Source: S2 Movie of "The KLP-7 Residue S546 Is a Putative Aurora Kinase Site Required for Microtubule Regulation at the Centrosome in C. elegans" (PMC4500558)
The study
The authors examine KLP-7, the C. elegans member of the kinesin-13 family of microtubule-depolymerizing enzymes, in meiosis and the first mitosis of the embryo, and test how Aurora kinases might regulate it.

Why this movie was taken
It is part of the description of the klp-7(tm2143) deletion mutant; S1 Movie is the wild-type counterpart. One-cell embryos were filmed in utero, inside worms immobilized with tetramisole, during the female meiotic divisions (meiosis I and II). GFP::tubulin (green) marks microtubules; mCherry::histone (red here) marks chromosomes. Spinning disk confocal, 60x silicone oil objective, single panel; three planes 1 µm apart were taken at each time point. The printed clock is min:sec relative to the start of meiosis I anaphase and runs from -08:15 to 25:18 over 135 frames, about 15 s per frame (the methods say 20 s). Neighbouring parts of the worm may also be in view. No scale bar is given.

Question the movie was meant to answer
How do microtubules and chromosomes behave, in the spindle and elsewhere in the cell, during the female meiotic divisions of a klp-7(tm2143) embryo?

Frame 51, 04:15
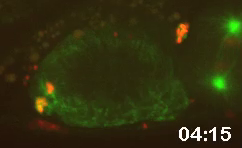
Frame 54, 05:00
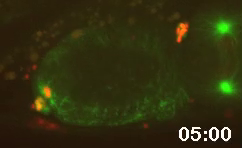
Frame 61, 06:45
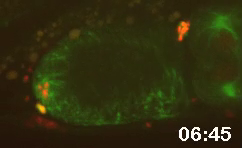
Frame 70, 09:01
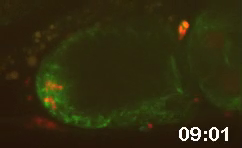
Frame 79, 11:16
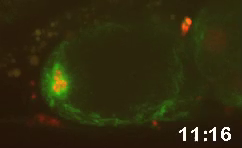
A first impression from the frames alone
A first polar-body bulge forms and is taken back, and its chromosomes join the meiosis II cluster. The outer histone set becomes a dense body in a notched bulge (about 06:30-08:01), then elongates, loosens into spots inside the outline by 09:01 and merges with the retained set by 09:46. This points to failure to finish or hold abscission rather than failure to start furrowing. Regression of polar-body furrows is known in other oocyte spindle mutants. That it happened here is inferred without a membrane label.

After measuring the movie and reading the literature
A first polar body forms, then is reabsorbed
In the one filmed worm embryo lacking the microtubule-trimming protein KLP-7, chromosomes being thrown out in the first polar body sat as a tight body at the cell edge for about two minutes, then moved back into the egg and joined the second meiotic division.

What this movie cannot test comes first: there is no membrane, myosin or midbody label, and only one klp-7(tm2143) meiotic embryo is available. Ring closure, sealing and cause are therefore open.

What is seen is clear, in 1 of 1 klp-7 embryo. After anaphase I the outer chromosome set condenses and, in frames 59-66, sits as a dense, tubulin-rich oval at the cell edge with a notch beside it. Its centre lies 1.7-3.7 px beyond the interpolated outline in frames 57-66. It then crosses inward, to +2.3 px at frame 69 and +13.9 at frame 71, while its brightest pixels fade and separate spots appear. By frame 73 it has merged with the retained set. The merged cluster goes through meiosis II; no polar body remains in later frames sampled and three nuclei form inside.

In wild type (0 of 1) the same measurement keeps the first polar body at the edge, -1.3 to +7.3 px apart from one reading of +11.1, while the retained chromosomes lie 17-25 px inside. That control supports the inward movement, but it also shows that a true polar body can score slightly inside the fitted line. The small protrusion alone does not prove extrusion.

The first reader's interpretation, that abscission failed to finish or hold, is the best reading for this embryo (about 80%) but is inferred. For it: the bud's chromatin stayed dense for about two minutes while the retained set had loosened, and it loosened soon after returning. Against it: the bulge is shallow, and the dark gap in tubulin between the two sets was as deep before the bud as during it, so no new barrier is shown. The outer share of histone signal fell as the bud formed, perhaps because part of the set escaped, but saturation makes that weak. The main rival is a set pressed in a shallow bump that never constricted far.

The source paper counts failed first polar bodies in 7 of 18 klp-7 embryos and shows this embryo before and after the event in Fig 1B, without the temporary bud. S1 Fig shows mitosis only. The nearest paper opened, on CLS-2 and related mutants, used membrane markers and saw pinched furrows regress and release chromosomes in 3 of 11 mei-1(RNAi) oocytes. Gigant 2017 on klp-7 oocyte cytokinesis could not be opened and may already report this.

So this is a real, single example of a known kind of failure. What it adds is its timing and the change in chromatin state in a klp-7 embryo.

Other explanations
1) The outer set was pressed in a shallow cortical bump with little constriction, so furrowing hardly began (about 17%). For: small protrusion, no membrane label, gap in green already present before the bud. Against: separate oval, notch, and two chromatin states side by side for about 2 min. 2) A sealed polar body overlying the cell in projection (about 2%). Against: it loosens into spots, is enclosed by the meiosis II microtubules, and no body remains. 3) Drift or focus change (about 1%). Against: it moves relative to the fitted cell edge and the retained set; histone signal is kept. A pull by microtubules of the retained set is a possible cause, not a rival, and is untested; no single linking bundle was identified.

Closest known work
Nearest opened: PMC7571700 (cls-2, klp-18, mei-1 oocytes). With a membrane marker, 3 of 11 mei-1(RNAi) oocytes had furrows that 'pinched together but then regressed and released chromosomes back into the oocyte cytoplasm'; with NMY-2, 5 of 11 oocytes with enlarged rings constricted extensively and then regressed. Same event, different gene, better markers. What is left as new: one klp-7 embryo doing this, and the timed dense-then-loose change of the bud chromatin. PMC4500558 (source, opened): same allele and embryo, failures counted, route not given. PMC1635065 (opened): eggshell-defective embryos keep the first polar body's chromosomes for meiosis II; no transient bud in passages read. PMC10775986 (opened), PMC11288632 (opened) and PMC10156168 (opened): no polar body regression in passages read. Gigant et al. 2017, PMC5450848: not openable; its title says KLP-7 prevents 'cytokinesis defects in oocytes', so even the klp-7 case may be published. Connolly et al. 2015, PMC4576866: not openable.

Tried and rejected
First wild-type edge fit failed (values of -30 to -87 in most frames between 56 and 77); redone with an adaptive threshold. Green gap between the sets as evidence of a seal: rejected, it is equally deep before the bud. Outer-share change as proof that chromosomes escaped the bud: rejected as proof because of saturation and tubulin overlap. A matching second event at meiosis II: an outer lump with a bridge (frames 111-117) ends as one of three nuclei inside the cell, but no closed bud was seen, so it is not counted.

